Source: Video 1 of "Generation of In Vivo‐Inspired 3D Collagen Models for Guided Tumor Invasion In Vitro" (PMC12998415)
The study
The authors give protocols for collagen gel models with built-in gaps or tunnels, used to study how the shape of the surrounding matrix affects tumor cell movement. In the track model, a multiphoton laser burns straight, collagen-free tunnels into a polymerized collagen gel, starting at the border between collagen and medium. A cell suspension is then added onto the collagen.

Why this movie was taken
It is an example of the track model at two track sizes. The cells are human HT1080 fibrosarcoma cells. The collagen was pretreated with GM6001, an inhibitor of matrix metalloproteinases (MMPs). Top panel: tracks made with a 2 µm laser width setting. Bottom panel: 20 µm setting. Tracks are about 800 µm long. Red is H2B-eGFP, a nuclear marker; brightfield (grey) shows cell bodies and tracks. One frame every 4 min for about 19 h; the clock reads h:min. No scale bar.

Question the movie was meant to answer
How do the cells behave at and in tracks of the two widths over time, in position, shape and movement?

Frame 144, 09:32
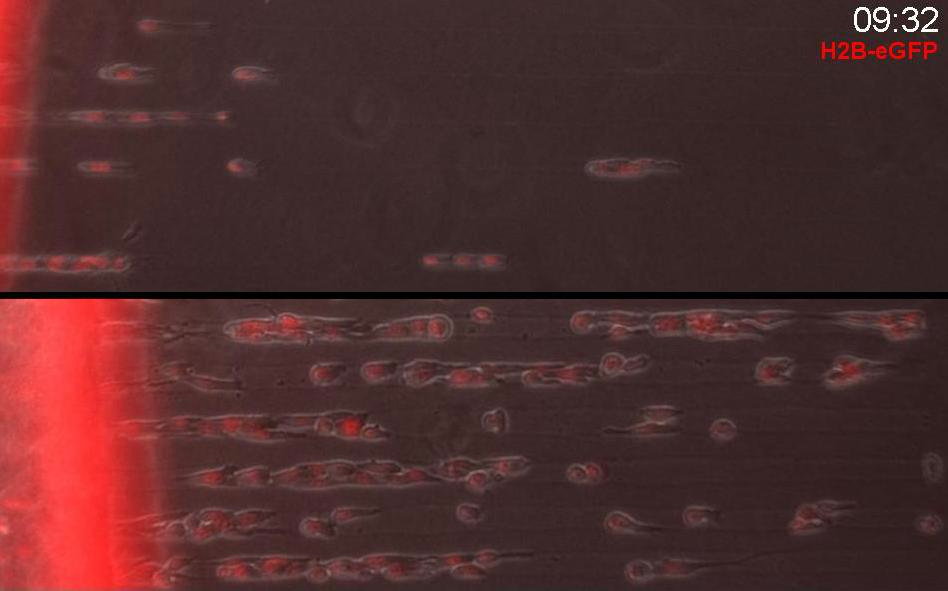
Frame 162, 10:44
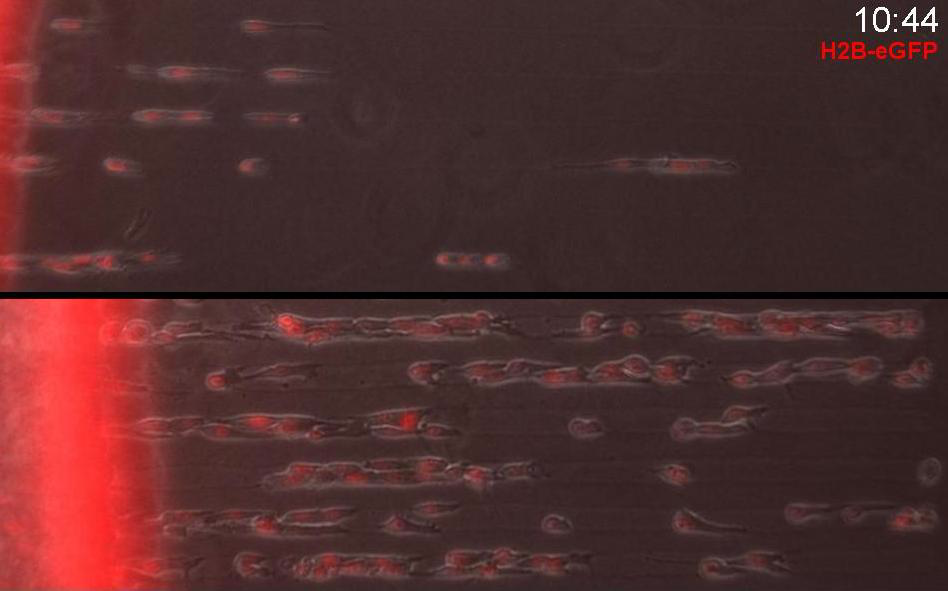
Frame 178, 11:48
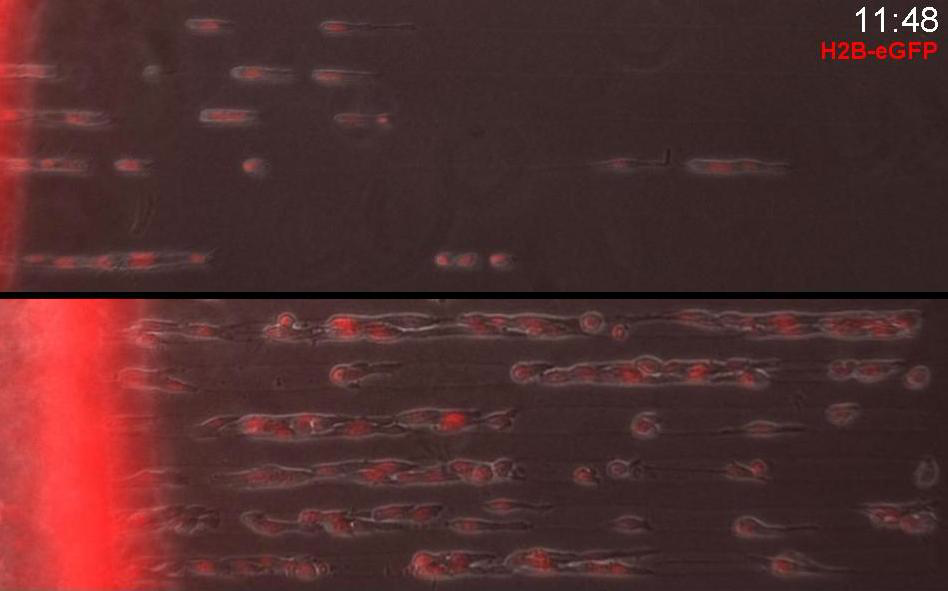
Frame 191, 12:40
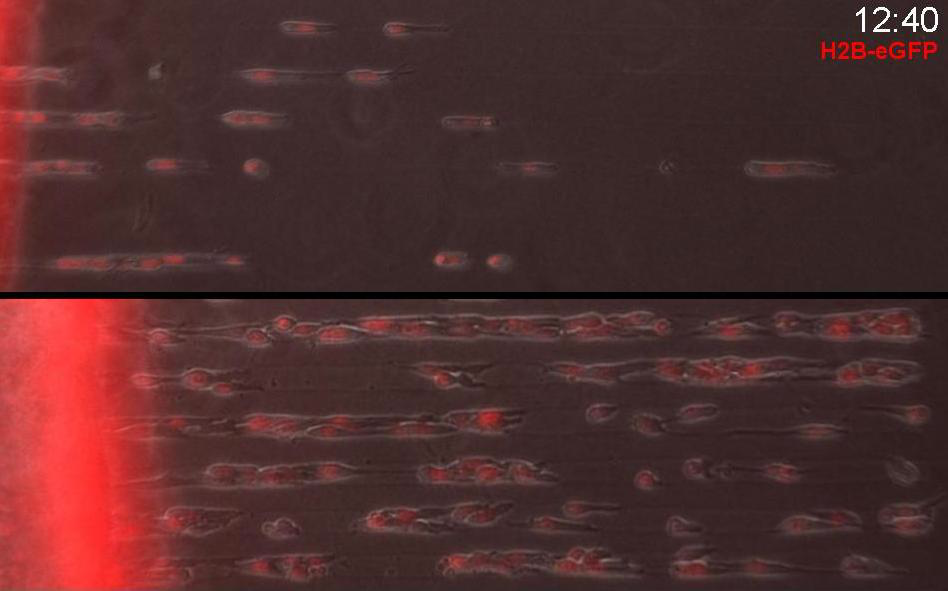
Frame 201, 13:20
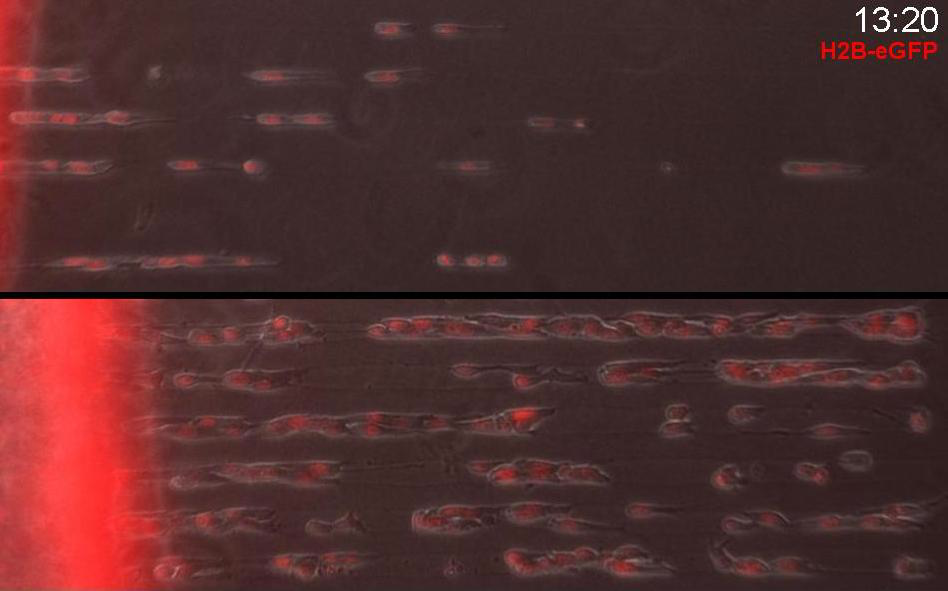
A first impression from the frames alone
One narrow track has a stop point that stays in place for about 10 h whichever cells are in front. Seen: the front of the three-cell group is already near this depth at 09:32. It moves only slightly ahead around 14:04, falls back, and is still there at 19:28 after the packed train has joined and compacted behind it. No cell in this track goes clearly farther, while cells in other narrow tracks do. Inference: the stop belongs to the place, such as an incomplete, pinched or out-of-plane tunnel segment, rather than to a slow leader as the notes suggest. If so, pressure from a whole train of MMP-inhibited cells cannot open the obstacle, and this track should not be used to infer leader-limited queueing or speed.

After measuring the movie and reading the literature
Ten-hour stall in one narrow collagen tunnel
In one narrow tunnel the same front cell stays near one spot for the last 9.8 hours while others pack behind it, but because that cell is never replaced, the movie cannot tell a damaged tunnel from a cell that simply stopped.

HT1080 cells enter narrow laser-cut collagen tunnels while their matrix-degrading enzymes are inhibited. The first reader saw the front in track 5 stop halfway for ten hours and inferred a faulty place in the tunnel.

What could not be tested comes first. The collagen was not imaged here, the stop point was not re-cut, and the tunnel at the stop could not be read before cells covered it. The cause stays open.

The stall is real. The front advances at ~64 px/h, then stays between x=508 and 551 from frame 146 to 293 (9.8 h), with one ~30 px excursion and return. A train arrives and compacts behind it. Nothing passes.

One part of the claim is wrong. The stop does not persist 'whichever cells are in front'. The leading nucleus can be linked through the stall, and in 0 of 3 close encounters does the follower overtake. Place and leader are therefore confounded.

Evidence cuts both ways. Against an obstacle: track 4, 1 of the 4 other occupied narrow tracks, holds a packed group with its front at x 249-299 for ~11 h, in a stretch an earlier pair had crossed and with tunnel ahead along which a cell later returned. So long stalls with packing occur without a blocked tunnel, in one case. And track 5's tunnel appears in averaged brightfield as a line beyond the stop, to x~870. For an obstacle: at finer resolution that line drops to background at x 560-575, just ahead of the farthest front, and it tends to be fainter than in tracks 1 and 2. A similar dip in track 4 was crossed, so the gap is suggestive, not proof. Track lines step sideways at x~600 (tracks 2-6), but the front dwells short of that joint.

I put a cell-limited stall at ~50% and a tunnel defect at ~42%. That is close, so the verdict on the interpretation is 'cannot tell'. The further conclusion, that a train's pressure cannot open an obstacle, does not follow, because no obstacle is shown. The caution against reading this track as pure leader-limited queueing is fair.

The source paper already warns that incomplete or misaligned narrow tracks stop migration (Fig. 6C, Table 2), and Beunk 2022 mentions shifted ablation areas and 'stop phases'. In what I read, neither reports this stall. It is a single instance of a known kind of event, of low interest. Imaging the collagen in track 5 before seeding would decide it.

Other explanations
(A) Tunnel defect in track 5 (pinched, incomplete or out of plane; the reader's reading), ~42%. For: nothing passes x~551; the line dips to background at x 560-575, ~10-25 px beyond the farthest front and just before the tile joint; the line ahead of track 5 tends to be fainter than in tracks 1 and 2, also uncrossed there (x 680-800: 0.9-1.17 versus 0.95-1.87, overlapping); the faint sixth track at row ~215 shows no clear cell migration; the paper describes such faults. Against: the line resumes and runs to x~870; a similar dip in track 4 was crossed; the excursion and return.
(B) Stop at the tile joint itself, ~4%. Track lines step sideways ~4-7 px at x~600 in tracks 2-6, and ~5 px at x~380 in track 4. The front dwells 50-90 px short of x~600, and track 4's cells crossed both joints. A joint-related gap just before it belongs under A.
(C) End of track: rejected, line to x~870. (D) Frozen or repeated frames: rejected. Remainder ~4%: other.

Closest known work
PMC12998415 (source, opened) is nearest for the proposed cause: incomplete or misaligned narrow tracks are said to stop migration. Differs: cell-free stills, not this track.
PMC9110550 (Beunk 2022, the movie's origin; text opened in passages; its figures and movies could not be opened). Same: HT1080, GM6001, 2 and 20 µm tracks, 4-min frames; drift 'sometimes resulted in slightly shifted ablated areas'; mean speed 'included also the stop phases'; cells widen narrow tracks 3-8 times. Differs: no stall of a train behind one leader in the passages read.
PMC12410839 (opened, passages). Same: confined invasion, leader cells, jamming. Differs: rupture of A431 strands in microchannels.
PMC13117676 and PMC10753497 (abstract openings only): single-cell trains with leaders and followers; jamming at a collagen interface.
Left as new: only the timing and position of this stall, and the same-movie comparison with track 4.

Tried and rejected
First kymograph and zoom were on a wrong row (a wide track) and were discarded for track 5. The tunnel line in early frames (1-118) was near the off-track null, so track 5 before cell arrival could not be tested. Threshold front detection failed for track 1 because of the clock text. A stop exactly on a tile joint was rejected by position. Nuclear counts in packed trains were unreliable. My first reading, that track 5's line is continuous past the stop, was too strong: at finer resolution it has a gap at x 560-575. I therefore lowered the cell-limited reading from ~60 to ~50% and moved the verdict from 'not supported' to 'cannot tell'.

